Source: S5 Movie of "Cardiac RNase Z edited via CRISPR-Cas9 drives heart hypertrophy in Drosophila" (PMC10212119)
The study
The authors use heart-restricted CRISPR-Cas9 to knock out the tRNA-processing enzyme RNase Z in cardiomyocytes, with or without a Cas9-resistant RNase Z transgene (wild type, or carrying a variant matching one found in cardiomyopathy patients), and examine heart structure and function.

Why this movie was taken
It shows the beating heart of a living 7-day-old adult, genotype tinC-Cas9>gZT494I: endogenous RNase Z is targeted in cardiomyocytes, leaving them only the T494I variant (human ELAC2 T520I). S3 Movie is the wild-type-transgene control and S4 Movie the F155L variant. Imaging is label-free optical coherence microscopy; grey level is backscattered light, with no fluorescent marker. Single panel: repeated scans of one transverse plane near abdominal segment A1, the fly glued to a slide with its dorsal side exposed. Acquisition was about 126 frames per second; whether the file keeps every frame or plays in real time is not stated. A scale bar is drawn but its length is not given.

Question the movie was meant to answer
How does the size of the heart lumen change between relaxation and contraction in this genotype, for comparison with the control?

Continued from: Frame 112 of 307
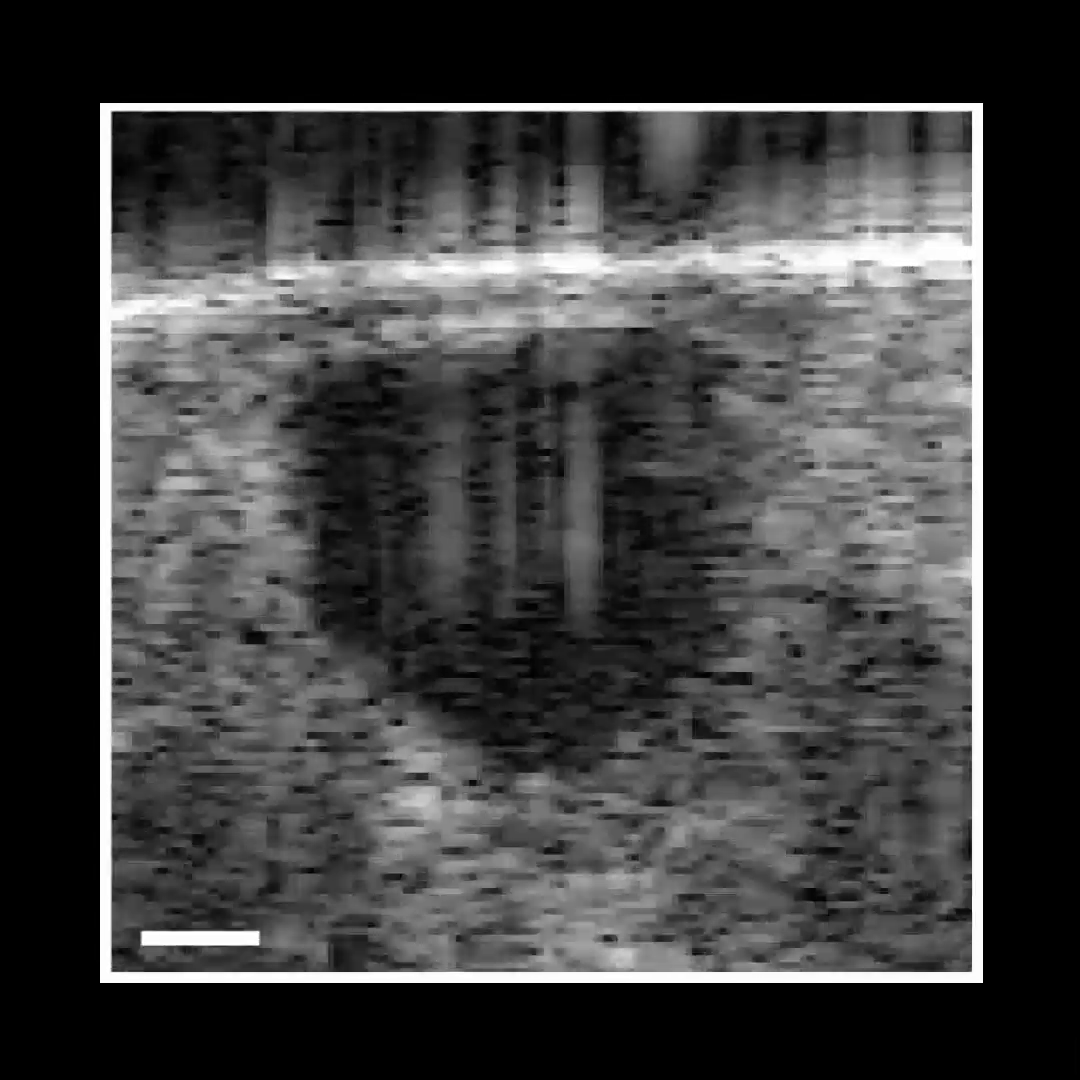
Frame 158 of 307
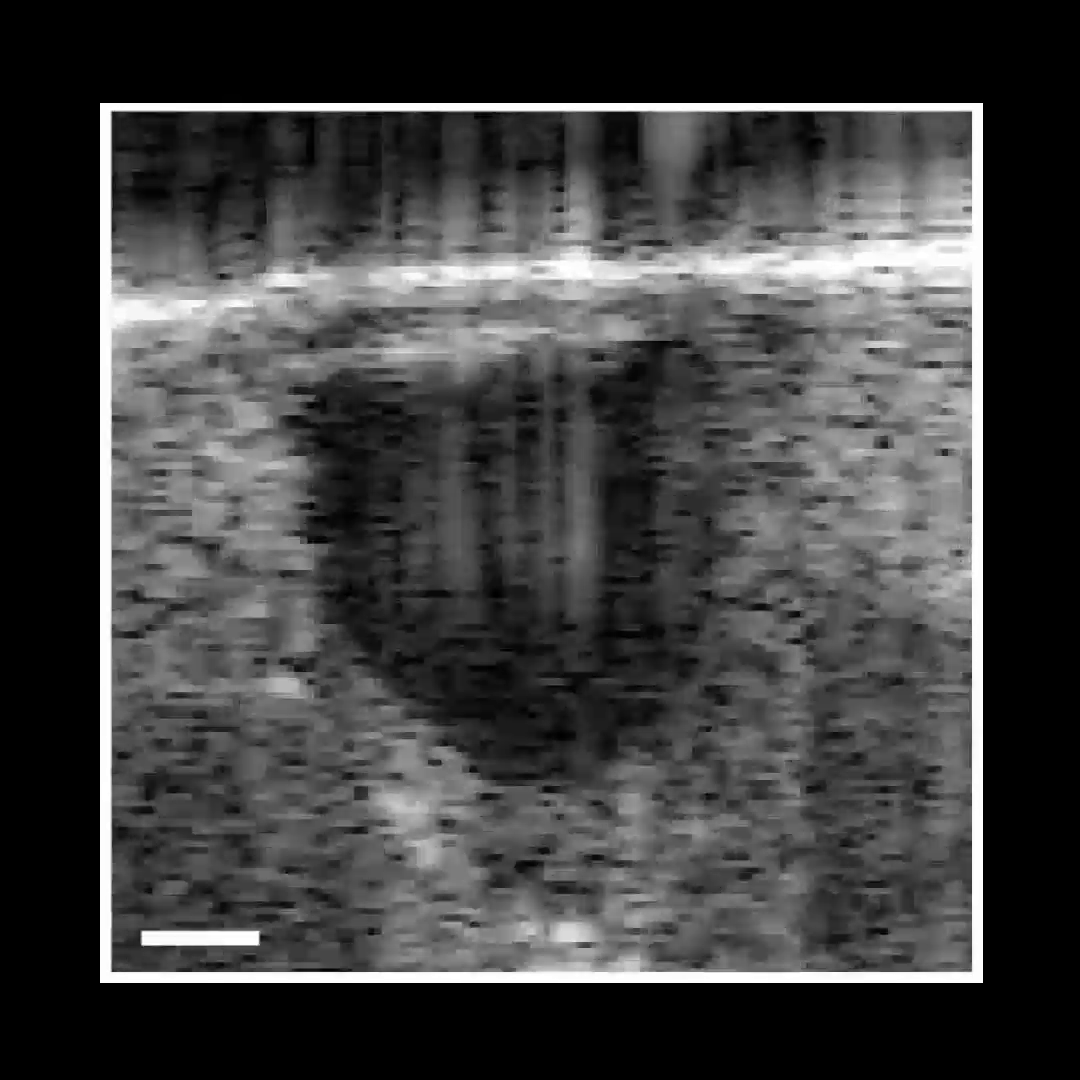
The T494I heart is in the same working state as about 46 frames earlier: cardiomyocytes contract with a repeat of about seven frames, and the chamber neither dilates nor shrinks noticeably. In the latest beat the lumen narrows over about three frames from roughly 3.8 to 3.2 scale bars and the floor rises by almost half a bar. Two frames later the floor is fully back, while the width has regained only about two thirds, so the heart is still refilling now.

The two flanks of the lumen move inward by similar amounts, about 0.3 to 0.4 bar each, yet the pericardial gap opens mainly beside one of them. Tissue may tether the two sides unequally, so that only one pulls clear of the body wall, though an oblique cut through the tube could look similar. The floor again recovers before the flanks, most clearly ahead of the flank opposite the gap, which supports an earlier ventral recoil.

Reopening looks complete in every beat, but without a sure time scale its speed, and so calcium removal, cannot be judged. Peak shortening is still modest, but only the control can tell whether it is reduced.

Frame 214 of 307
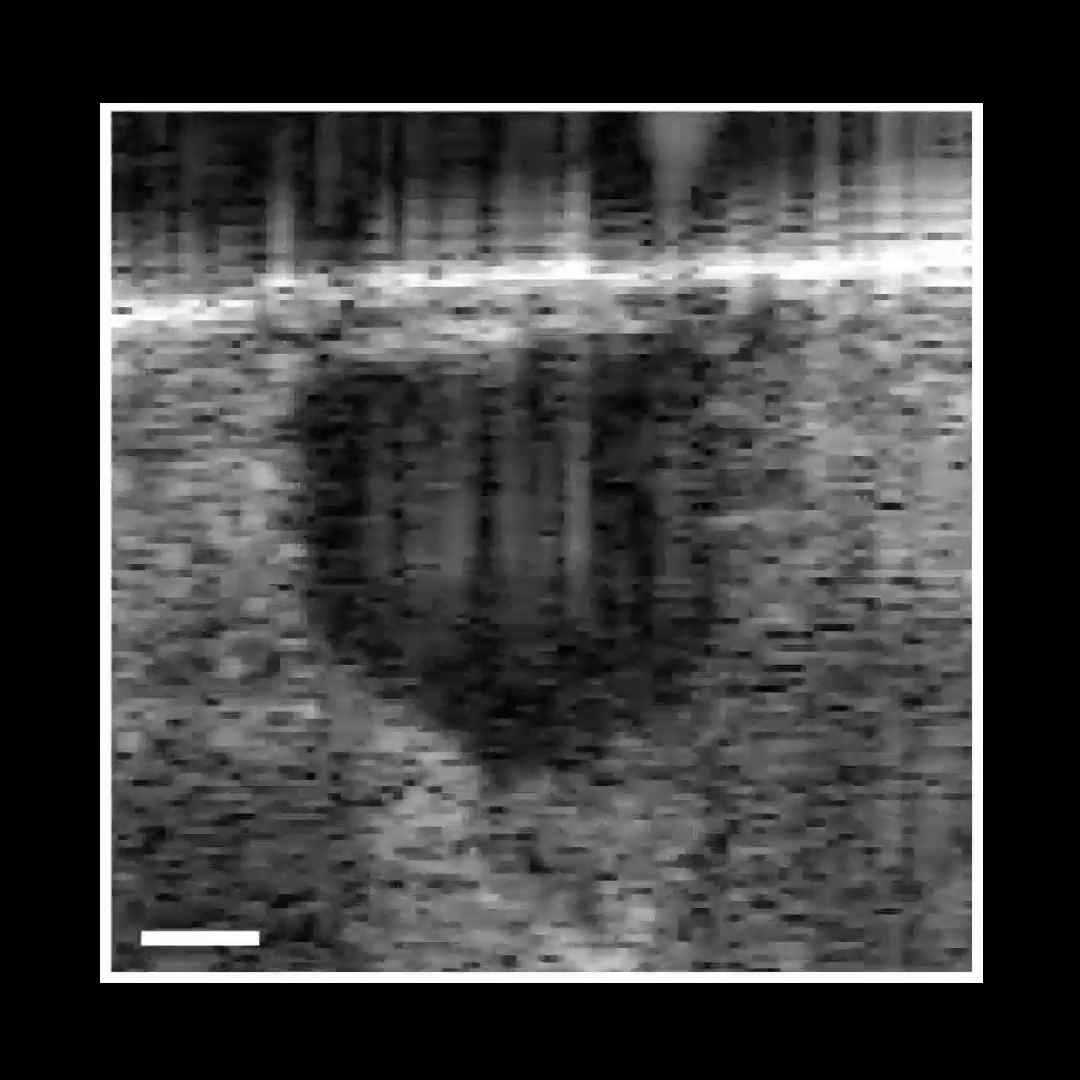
The T494I heart is in the same steady working state: cardiomyocytes still complete a beat in about seven frames, and the chamber refills to about its previous size. In the latest beat the lumen narrows over roughly two to three frames from about 3.6 scale bars to about 3, and somewhat more near its dorsal side, while the floor rises about 0.4 bar. Averaged over beats, these movements take only about a quarter to 30% off the cross-sectional area, leaving much hemolymph behind, though blurred edges make this rough and only the control can show whether it is reduced.

At greatest squeeze a brighter strip separates the lumen from the widened pericardial gap on one flank. It is probably the contracted heart wall with fluid on both sides. A thin arc also briefly lines the rising floor, possibly ventral muscle.

The floor is again down before the flanks finish moving out. That order keeps recurring, so it is probably a property of this heart rather than chance, although the lead is less than one or two frames.

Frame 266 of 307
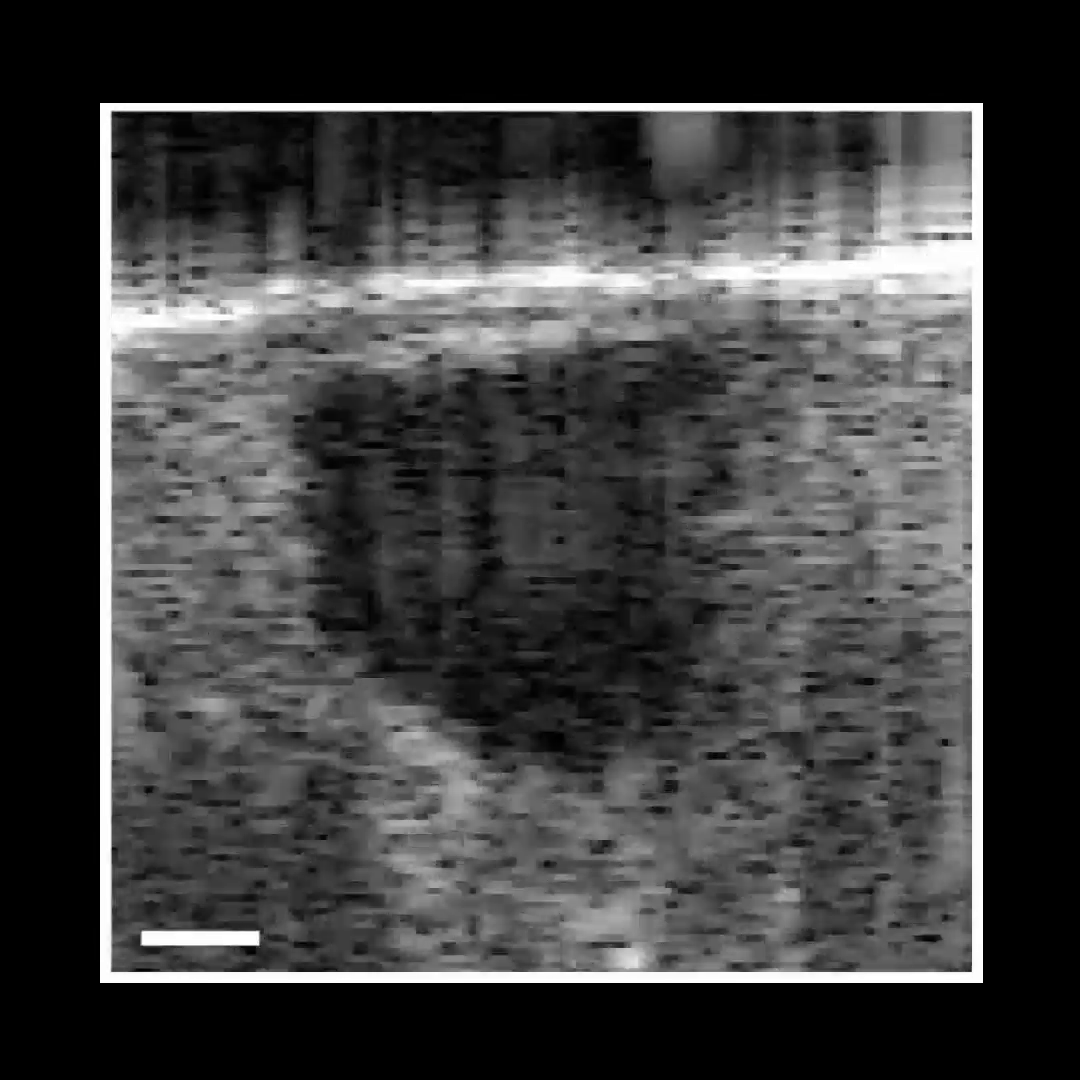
The T494I heart is still in the same working state: its cardiomyocytes keep the roughly seven-frame beat, and the refilled chamber is about as wide as before, near 3.6 scale bars. In the latest beat the lumen narrows to about 3.1 bars, roughly 15%, as the floor rises about 0.4 bar. This is slightly less than the usual fifth, but within what the blurred edges allow, so it does not show fatigue.

The chamber also changes shape. At peak squeeze its dorsal shoulders round off and the roof arches toward the cuticle as the pericardial gap opens; on relaxation the roof flattens and the corners return. Shortening circumferential myofibrils probably pull the wall toward a rounder outline, and connective attachments to the body wall then stretch it back into corners. Alary muscles are drawn only in A2–A5 of the adult (PMC10822924), so they may contribute little at this plane.

Here the lumen stays narrowed for about three frames. The floor then drops back almost completely in one, while the flanks, especially the one opposite the gap, need one or two more. That again fits earlier recoil of the ventral wall.

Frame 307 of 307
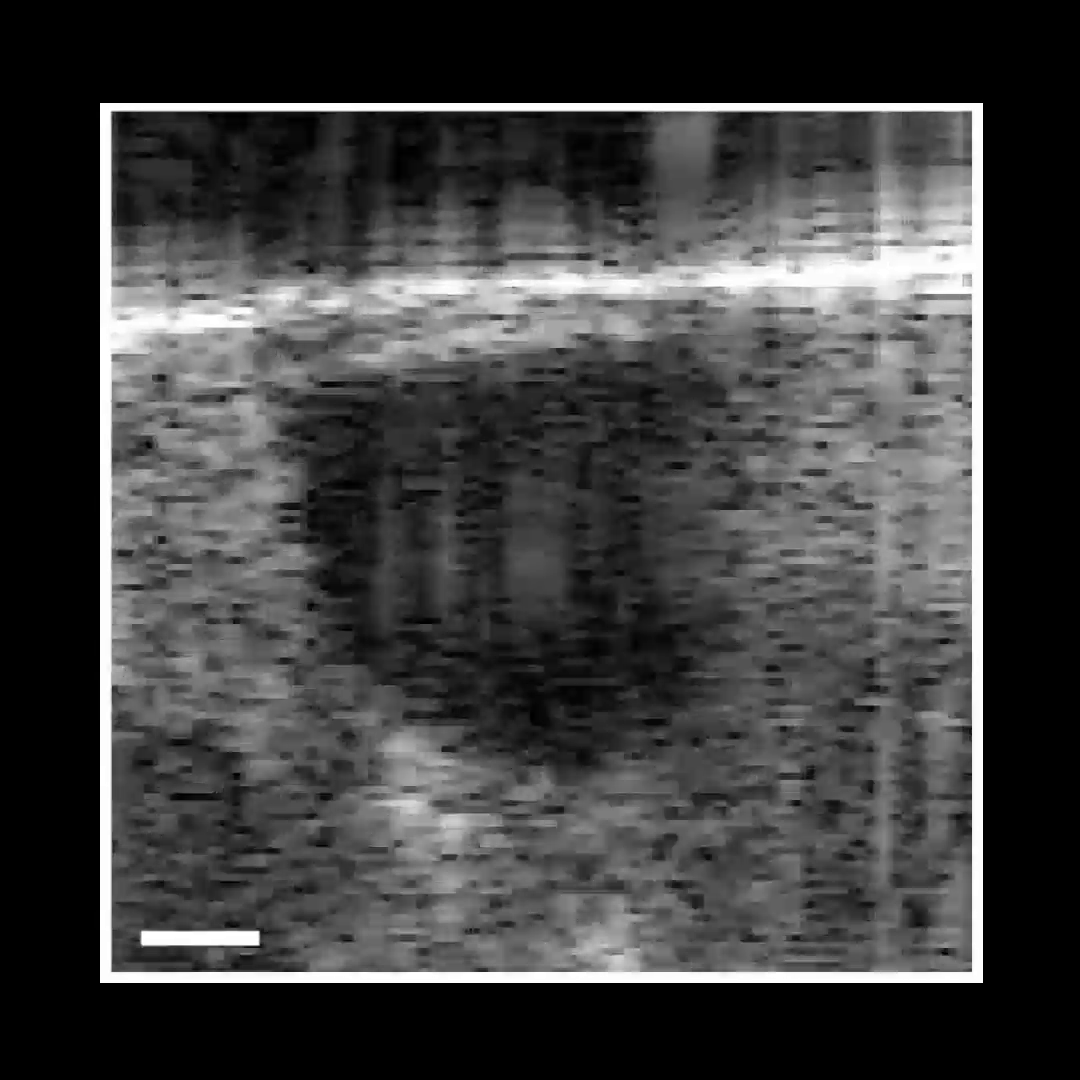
The T494I heart ends the recording in the same steady state, relaxed and refilled to about 3.5 scale bars wide. In the last beat the cardiomyocytes narrow the lumen to about 2.8–3.2 bars, roughly a fifth, mostly over two frames, and raise the floor about 0.4 bar. The chamber then regains most of its size in the next two frames and creeps outward more slowly. Recoil of the wall and its attachments may drive the fast part and hemolymph inflow the slow part.

At peak squeeze, dark gaps open beside both dorsal shoulders, larger on the usual side, and close on refill, which supports pericardial fluid occupying the space the wall vacates.

The beats together show a regular rhythm, consistent narrowing of about 15–25%, and a lumen that always stays wide open. In the wild-type-transgene control (S3) the same plane narrows by about half, so this heart cycles reliably but empties much less. One fly of each genotype cannot show that T494I is the cause, and this movie cannot show the tRNA or mitochondrial defect that might underlie it.

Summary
The adult fly heart drives its own beat: calcium entering the cytosol lets circumferential myofibrils shorten and squeeze hemolymph out. Calcium removal and elastic recoil of the wall and its attachments then probably reopen the tube; adult alary muscles are drawn in A2–A5 (PMC10822924), so their part near A1 is uncertain. In this heart, whose cardiomyocytes depend on T494I RNase Z, the chamber starts open (frames 1–2), contracts by frames 3–4 and is refilling by frame 6. The cycle repeats every 6.8 frames to frame 307. That is some 45 beats in 2.4 s if every frame was kept, or 18 per second, against about 6.5 per second in intact day-old adults (PMC4565115). Frames were probably skipped, so no speed can be trusted.

In each sampled beat the flanks move in and the floor rises about 0.4 scale bar. Pericardial gaps often open beside the shoulders, then the chamber refills within a few frames, floor first. The rhythm and extent of squeeze hold steady, but relaxed width slips from about 4.0 bars early to 3.7 late. The heart cycles reliably but never nearly empties.

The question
The T494I lumen narrows from about 3.7–4 scale bars when relaxed to about 3–3.3 when contracted, a change of 15–25%, usually near a fifth. Cross-sectional area falls by about a quarter to 30%. Contraction shows in frames 3–4, and in the beats just before frames 62, 112, 158, 214, 266 and 307. In the S3 control the lumen narrows from about 4.1–4.5 bars to about 2–2.4, roughly half, and loses around 70% of its area. So this T494I heart shortens much less and keeps more hemolymph at peak squeeze, while its relaxed chamber is no larger than that control's, if the bars are equal. Earlier work on flies living on a T494I transgene found both a dilated lumen and weaker contraction (PMC8419712); this pair shows only the weaker squeeze. One fly each, unstated bar lengths, blurred edges and possibly skipped frames limit the comparison.

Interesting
1. The relaxed chamber loses about 6% of its width and 10% of its area while the dorsal cuticle and roof drift ventrally by about 0.2 bar (frames 1 and 307). Filling or tone may be changing, but body settling or a shifted plane through the conical chamber is as likely. Moderately sure of the change, unsure of its cause. Test: longer volumetric scans in restrained flies of both genotypes.

2. During refill the floor recovers before the flank opposite the larger pericardial gap, in 43 of 44 beats. Ventral wall or muscle may recoil sooner, or the whole tube may drop back before its sides spread. Fairly sure of the order, unless heavy frame skipping has scrambled the sequence. Test: record every frame in T494I and control flies, with labelled myofibrils and ventral longitudinal muscle.

3. The rhythm stays regular, with beat intervals of 6.8 ± 0.5 frames, although emptying is incomplete. Pacemaking may be spared while force is limited. Regularity is fairly secure, that interpretation speculative. Test: calcium imaging with simultaneous wall tracking, plus pacing, against S3 controls.

